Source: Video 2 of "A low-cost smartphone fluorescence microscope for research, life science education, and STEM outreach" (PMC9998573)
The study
The authors build a cheap fluorescence microscope ("glowscope") from a smartphone, a clip-on macro lens, a recreational LED flashlight and theater stage-lighting filters, and test it mainly on living zebrafish embryos and larvae.

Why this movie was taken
It demonstrates a classroom activity on environment and traits. Embryos are filmed before and after a change in their water. The green signal is EGFP in the heart, under blue LED light; the line is probably Tg(myl7:EGFP), which labels cardiomyocytes, but the legend does not name it. After a title card, labelled clips are shown; in the acidity part, "Pre-treatment" is above and "Post-treatment (acidic water)" below, three animals in each. Acid treatment was 10% household vinegar in the water for 25 to 30 min (the paper gives both). The matching figure also covers 10 min on a 35 °C reptile pad, so a temperature part may be included; this is unsure. Playback is in real time; no clock or scale bar is visible in the frames checked.

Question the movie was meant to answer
Does the heartbeat differ before and after the environmental change, and if so, how?

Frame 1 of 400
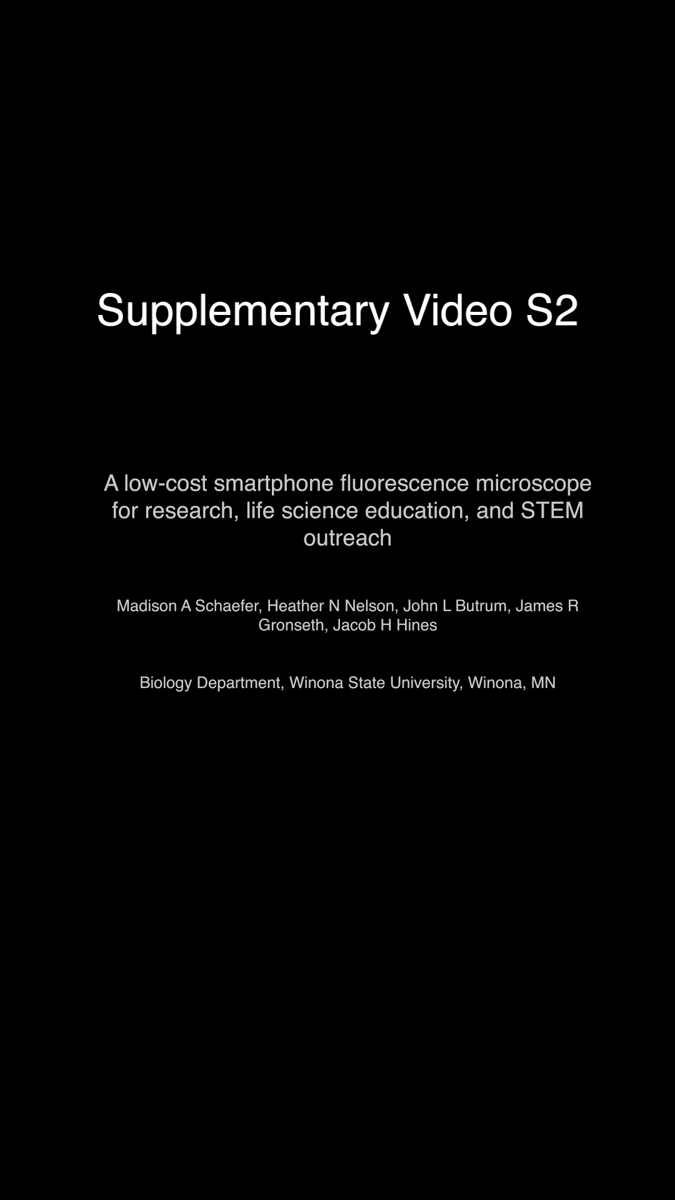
The system is the embryonic zebrafish heart, a two-chambered pump in which blood enters through the sinus venosus, fills the thin-walled atrium, and passes to the thicker ventricle and the outflow tract. Its cardiomyocytes carry EGFP, probably driven by the myl7 promoter, so the reporter should outline the muscle wall and make each contraction visible through the transparent body.

In zebrafish generally, pacemaker cells near the sinus venosus depolarize spontaneously. Gap junctions carry the excitation across the atrium, a delay at the atrioventricular canal lets the ventricle fill, and calcium entering each myocyte triggers actin-myosin shortening. Embryos this small get much of their oxygen by diffusion through the skin, so the heart can change its rate considerably without immediately starving the tissues.

The experiment asks how this rhythm responds to the surrounding water. Vinegar supplies acetic acid, whose uncharged form crosses membranes and could acidify the myocytes, probably slowing pacemaking and weakening calcium-activated contraction; warming, if included, would be expected to speed the pacemaker.

No heart is visible yet: this frame is only a title card, so neither the baseline rate nor the chambers' condition can be judged.

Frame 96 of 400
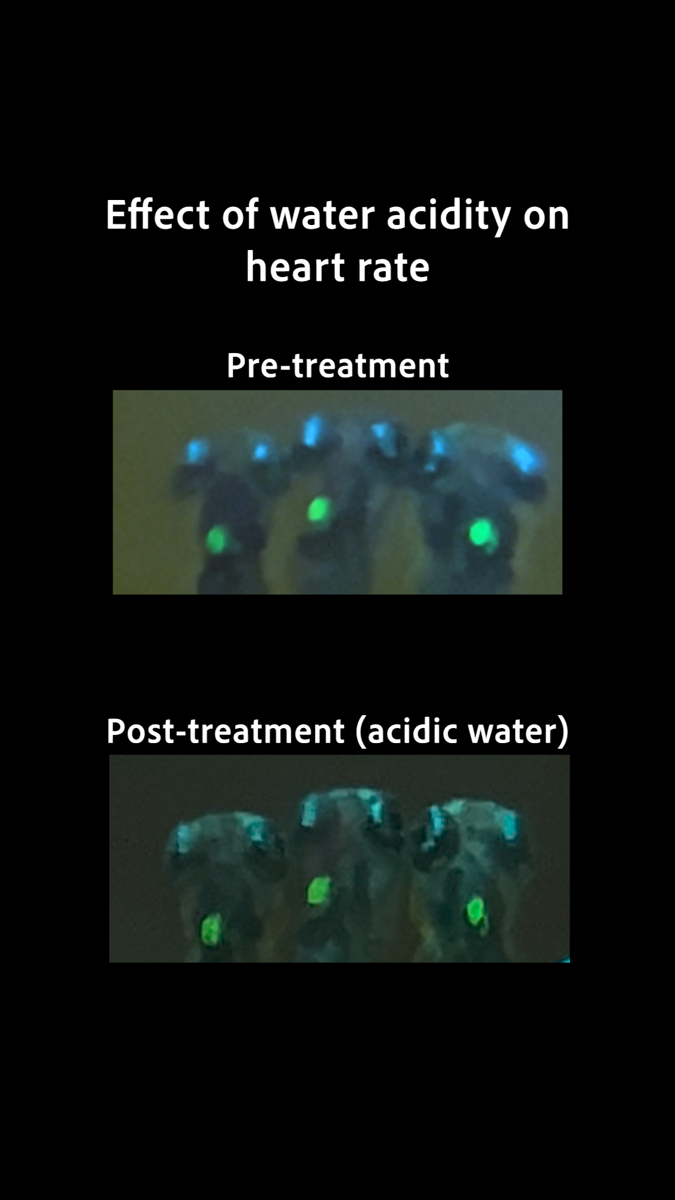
The cardiomyocytes are now visible in both conditions. EGFP marks one compact heart in each of three embryos, just behind the eyes, where the embryonic zebrafish heart sits. The animals hold the same arrangement before and after acid, so they are probably the same individuals, each its own control. My first note expected EGFP to outline the muscle wall; at this resolution it merges into a patch, so beats must be read from its changing shape and brightness.

In the right-hand untreated embryo, a dimmer fringe lies beside the bright patch, possibly the thin atrium next to the thicker ventricle. That animal's heart looks narrower after acid, which could mean it was caught mid-contraction, or that its filling, tilt or focus differs. Dimmer EGFP after acid is not evidence of weaker muscle, because the exposure also differs.

The treated myocardium is still present, but one frame of each cannot show whether the pacemaker has slowed.

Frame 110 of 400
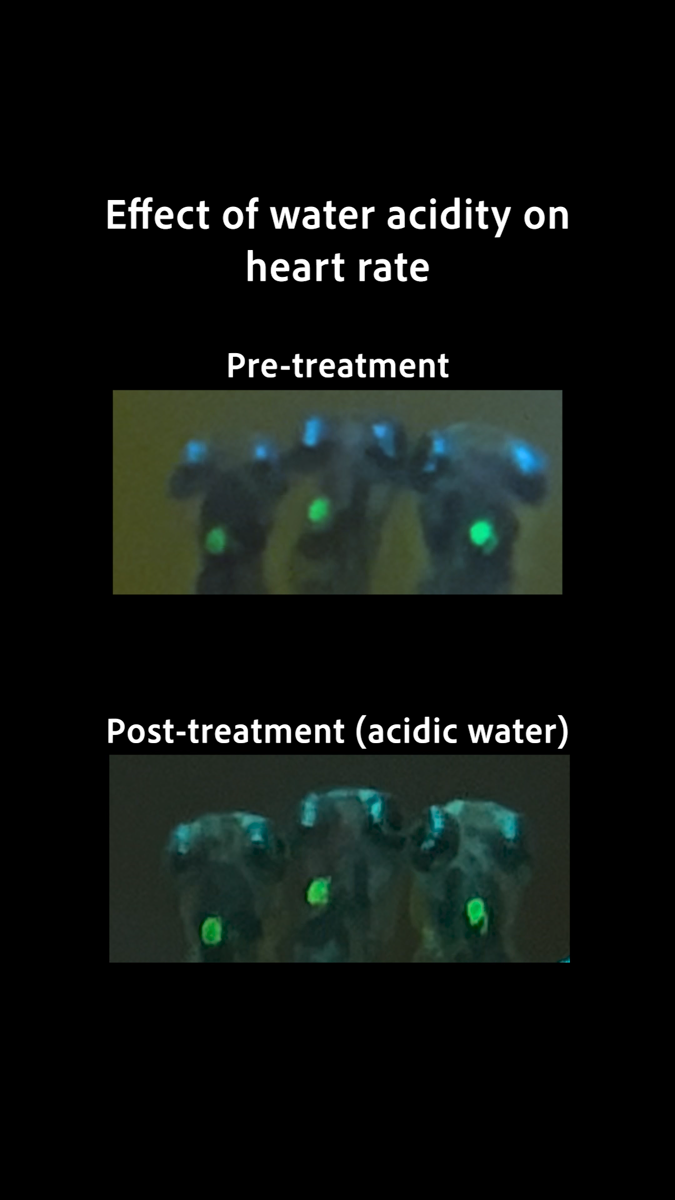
The hearts are pumping in both conditions while the heads and eyes stay still, so the motion belongs to the cardiac muscle and not to the whole animal. In the untreated left embryo, the EGFP patch dims and spreads, with a faint fringe at its side, then tightens again by the current frame. This fits a chamber that fills, thinning its labelled wall, and then shortens as calcium drives actin and myosin, though movement out of focus could add to the dimming. The middle heart broadens a few frames earlier and is compact again, while the right one changes least, as expected if each animal's pacemaker keeps its own phase.

After acid, the left heart opens into a dim rim and the middle one spreads into a broad, square outline, both midway through the interval, and both are tight again by the current frame. In the right heart, the trailing fringe swells into a rounder sac and then collapses to a thin strip, probably an atrium filling and emptying. Excitation and contraction therefore persist in all three, and the right heart's narrow look was partly just its moment in the beat. Each treated heart makes only about one swing, so slowing remains untested.

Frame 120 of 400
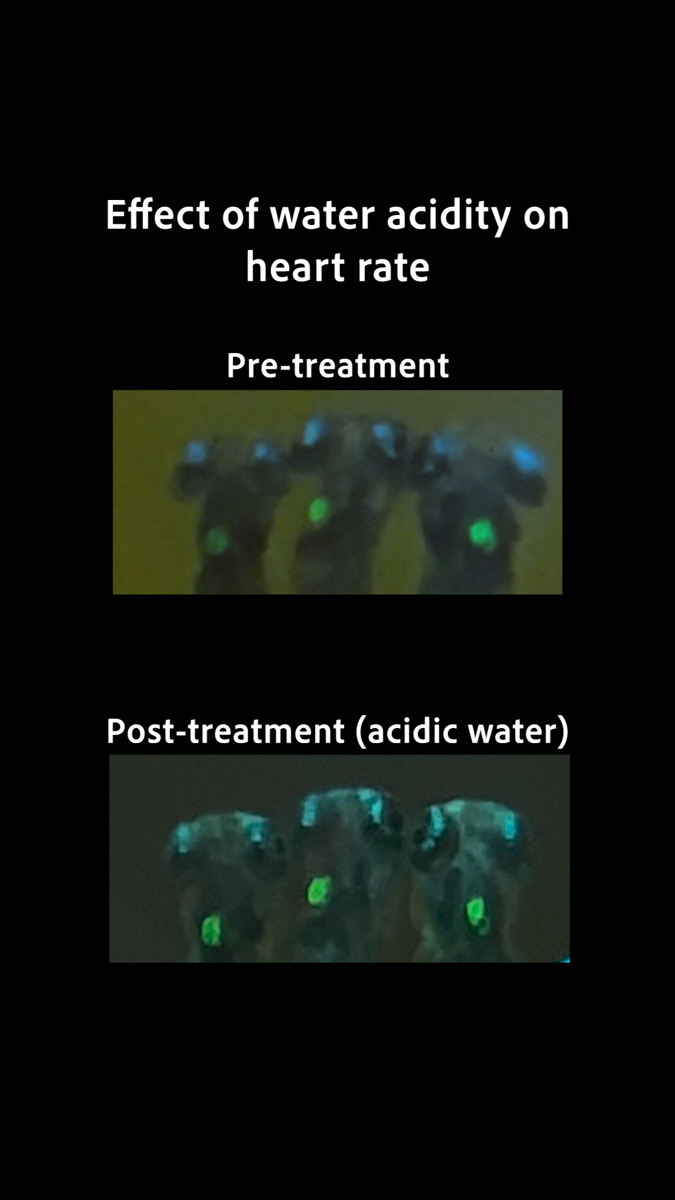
The untreated middle heart repeats its pumping movement: its EGFP patch broadens soon after the previous frame and is narrow again by the current one, as it did in the last interval. That recurrence suggests a rhythm set by its own pacemaker, with the myocardium relaxing as it fills and then shortening. The right untreated heart, which changed least earlier, now shows a broader main patch while the fringe beside it shrinks. If the fringe is atrium, this could be atrial emptying into a filling ventricle, though the two chambers are not cleanly resolved.

After acid, the left heart narrows and the middle one narrows and then begins to widen again. The right one's thin fringe swells back into a rounder sac by the current frame, probably an atrium refilling, so contraction persists in all three animals.

The untreated eyes dim along with the hearts, so exposure or light changed, and I should rely less on the dimming I earlier linked to filling. Over these two intervals the untreated middle heart has spread twice and its acid-treated counterpart once, an early hint of slowing that needs more beats.

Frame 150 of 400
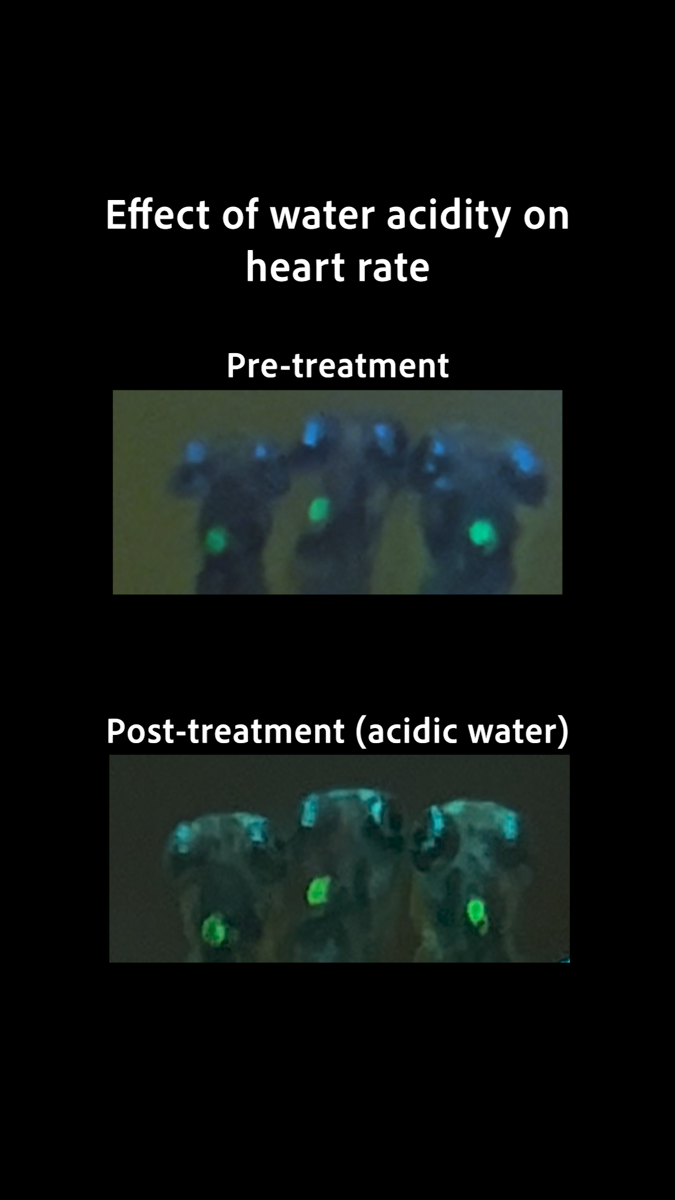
The untreated right heart appears to be moving blood between its two chambers. The dimmer fringe beside its main patch shrinks while that patch is broad, then returns as the patch tightens, and the main patch broadens twice in the interval, about 15 frames apart. This second exchange strengthens the idea that the fringe is atrium, emptying as the ventricle fills and refilling as the ventricle contracts, although rocking of the whole heart could look similar. The middle and left hearts also broaden and tighten twice each, but the camera's colour and exposure drift, so their brightening says little about the muscle.

After acid, the left heart widens, narrows, then widens again into a rim around a darker centre about 22 frames later, probably labelled wall around a blood-filled lumen or two chambers side by side. The middle heart broadens only once. In the right one, the trailing fringe rounds into a small sac twice, about 20 frames apart, so this heart is beating too, seen at a less favourable angle.

Every untreated heart thus cycles in about 14 or 15 frames, while the treated ones take 20 or more. This is the first direct sign that the pacemakers run more slowly in acid.

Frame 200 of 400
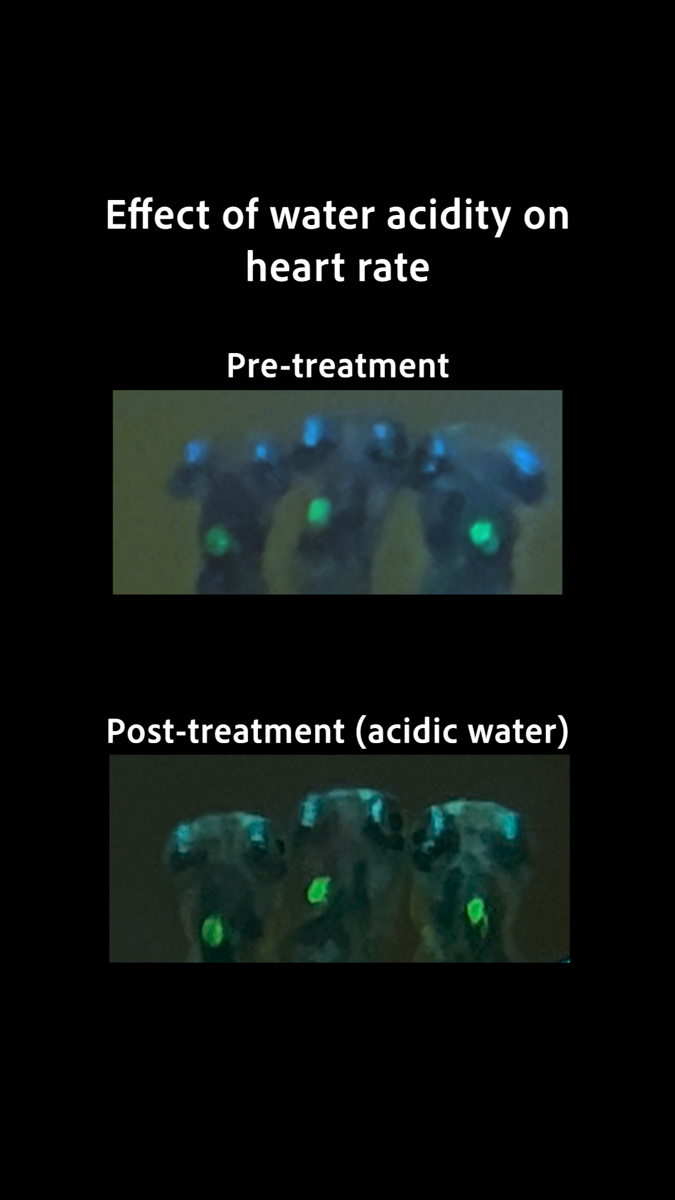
The acid-exposed hearts are still cycling, but at about half the untreated pace. The left one tightens from its rimmed outline, opens again around a darker centre, tightens, and opens and begins closing once more: two fillings in the interval. The last view shows a bright part beside a dimmer one, which favours two chambers side by side. The middle treated heart broadens twice, about 27 frames apart, narrowing each time to a notched shape. The right one also completes two cycles, its trailing fringe rounding into a sac and then thinning to a strip as the main patch changes from narrow to broader. That sequence fits an atrium emptying into a ventricle, so weak contraction need not be invoked; the angle alone can make its movement look small.

Before acid, the left and middle hearts each spread and recompact four times over the same 50 frames. The right one keeps the same pace, its main patch broadening as the fringe beside it shrinks, which supports atrium-to-ventricle exchange at every beat.

Any acid effect here is therefore not arrest. It is a longer interval between beats, most marked in the middle animal, as expected if acid slows the pacemaker while its excitation still reaches muscle that can shorten and relax.

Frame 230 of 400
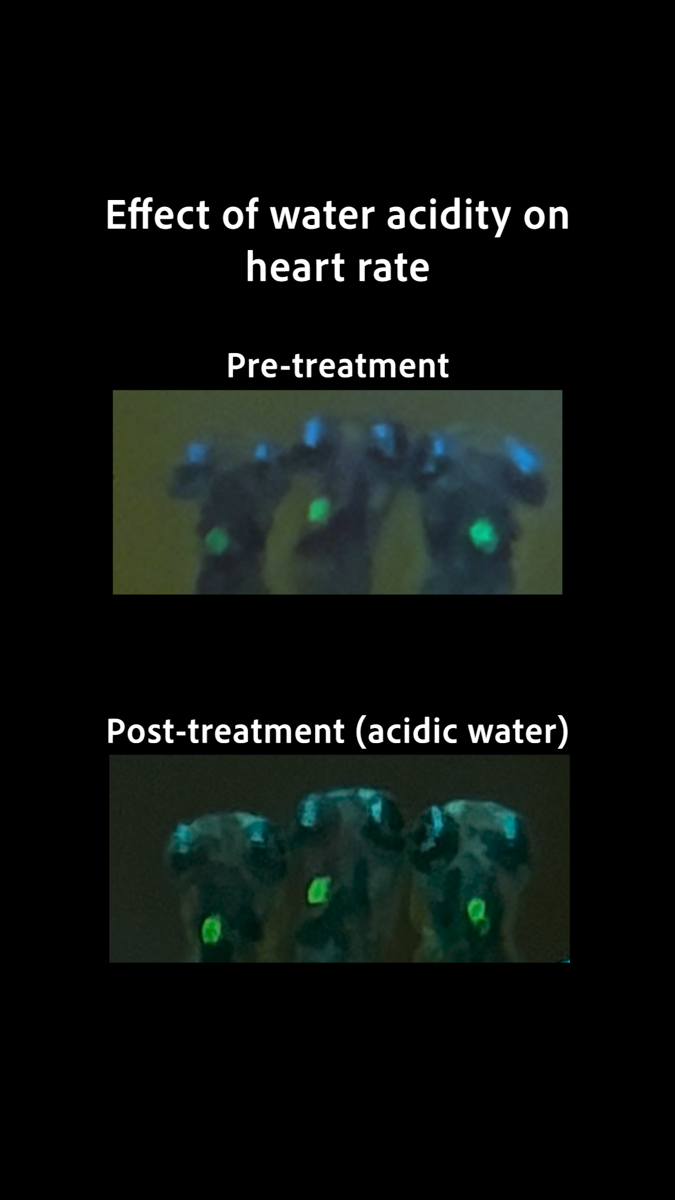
The acid-exposed right heart gives further evidence that it is working. Its EGFP patch shifts between a compact form and a small rim around a darker centre, while its trailing fringe rounds into a sac and thins to a strip and the eyes stay still. The sac form appears near the start and again at the end, about 21 frames apart. This fits a labelled wall opening around blood and closing again, with an atrium refilling in turn. The left treated heart opens into a wider, dimmer outline midway and then narrows. The middle one broadens once, tightens to its notched shape and only slowly widens again, so its myocytes are still relaxing between contractions.

Before acid, the middle heart spreads and recompacts twice in the same 30 frames, about 13 frames apart, and the left one does the same. In the right one the fringe shrinks and returns as the main patch broadens and tightens, again compatible with atrial emptying into the ventricle.

The left and middle animals' hearts each complete two swings before acid for one after it, so slower pacemaking is again the simplest reading. Because the right heart's sac and main patch change in step, the whole beat seems delayed, and not just the ventricle's share of it.

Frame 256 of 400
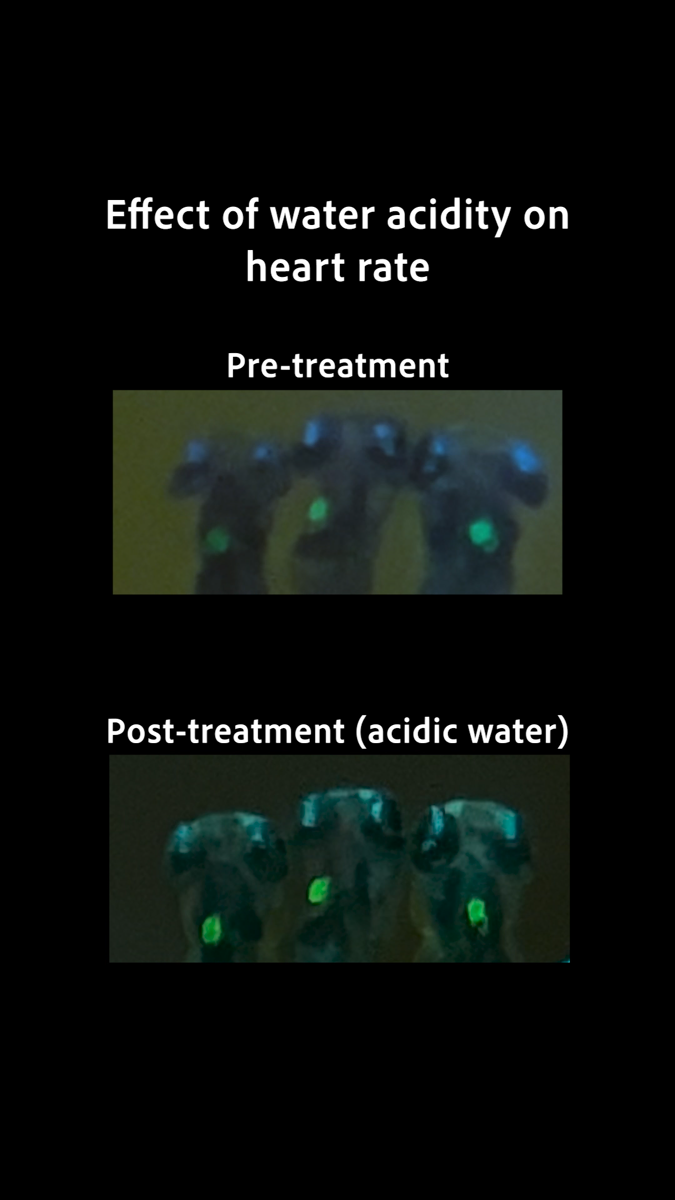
The acid-exposed hearts are still relaxing and contracting. In the left embryo, the EGFP-marked outline opens around a darker centre, widens with a dimmer part beside it, then tightens into a narrow bright patch. This fits a labelled wall stretching around incoming blood and then shortening. The middle heart broadens at about the same time and recompacts to its notched shape. The two animals share no electrical connection, so the match is probably chance. In the right heart the trailing fringe thins to a strip, swells into a rounder sac late in the interval and then begins to thin again, probably one atrial refilling and the start of the next emptying.

Before acid, the middle heart broadens, recompacts, spreads again into a broader, dimmer patch and ends narrow. That is two swings, about 13 frames apart, in the time the treated middle heart makes one, as in the last interval. The left untreated heart likewise spreads twice. The untreated right heart broadens midway and shows its fringe more clearly at the end, compatible with atrial refilling.

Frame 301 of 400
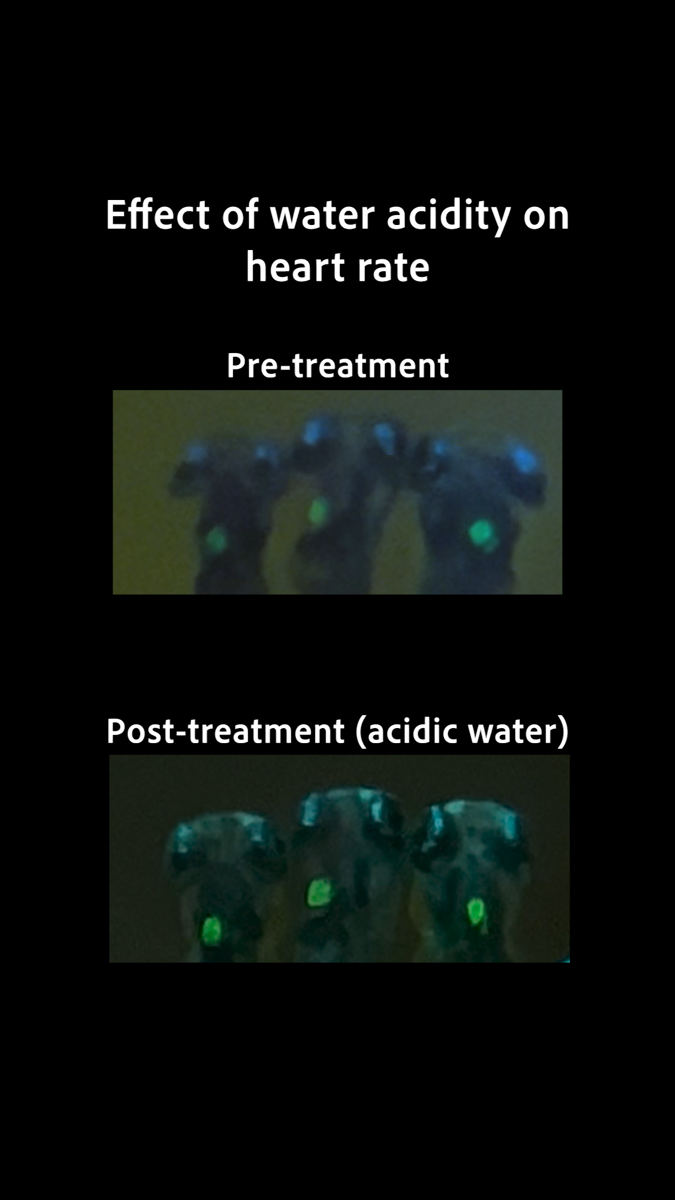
The middle embryo's heart again shows a slower pacemaker in acid. Before treatment, its EGFP patch spreads and tightens three times and is spreading a fourth at the end, at intervals of 13 to 14 frames. After acid, it broadens, holds its compact notched shape for a while, and broadens once more near the end, 28 frames after the first. Acid entering the myocytes could slow the pacemaker's depolarization and lengthen the pause between beats, but this movie shows no pH or electrical signal.

The acid-treated left heart opens around a darker centre twice, 25 frames apart, and closes twice. It ends compact while its middle neighbour is broad, so their earlier match was indeed chance, as expected of separate pacemakers. The right treated heart also cycles twice, 21 frames apart, its fringe rounding into a sac beside a rim around a darker centre. The untreated left and right hearts keep to about 14 frames per beat, so all three animals beat more slowly after acid, the middle one most. In the untreated right heart, the fringe fades and returns only modestly, adding little about atrial emptying.

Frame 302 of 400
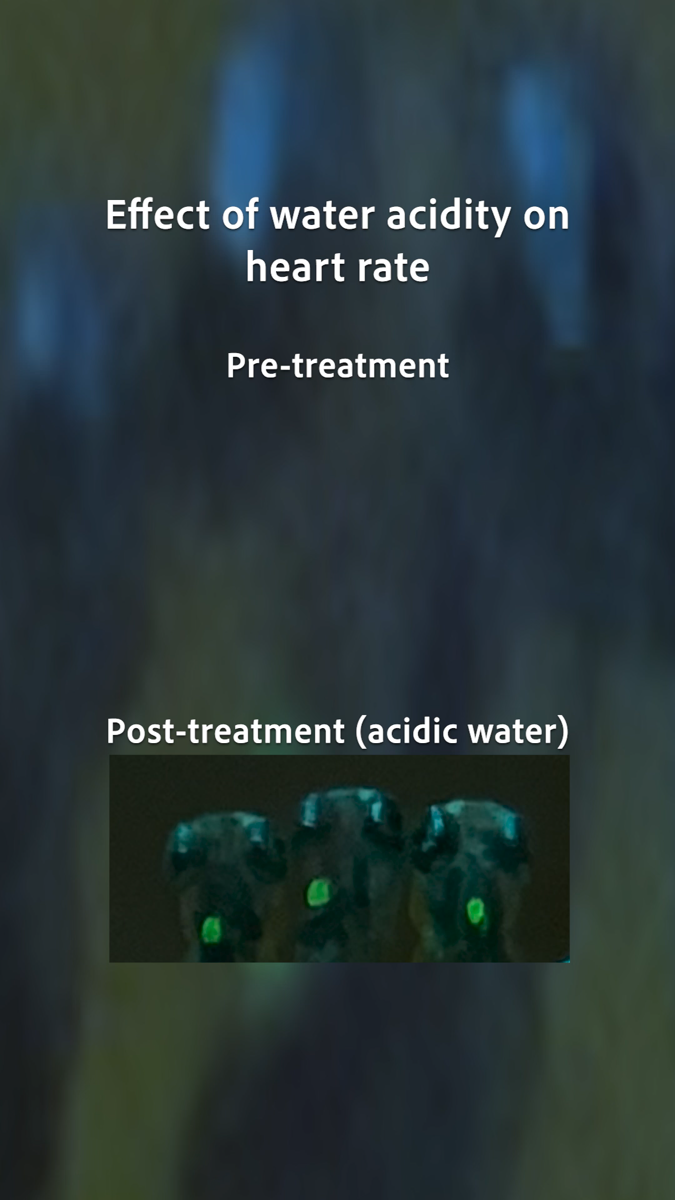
The acid-exposed hearts show no clear new phase of the beat over this single-frame step: the middle one remains broad and the left one compact. The right heart's darker centre looks slightly less distinct, but that is too small a change to call wall closure. A contraction and relaxation take longer than one frame, so near-stillness here is expected and says nothing about a pause in the pacemaker.

The untreated hearts drop out of view because their clip is blown up to fill the whole background for this frame, an editing fault: enlarged heads and bodies show behind the titles. The muscle has not stopped or lost EGFP, and nothing here bears on the rate comparison, in which the treated hearts have been the slower ones.

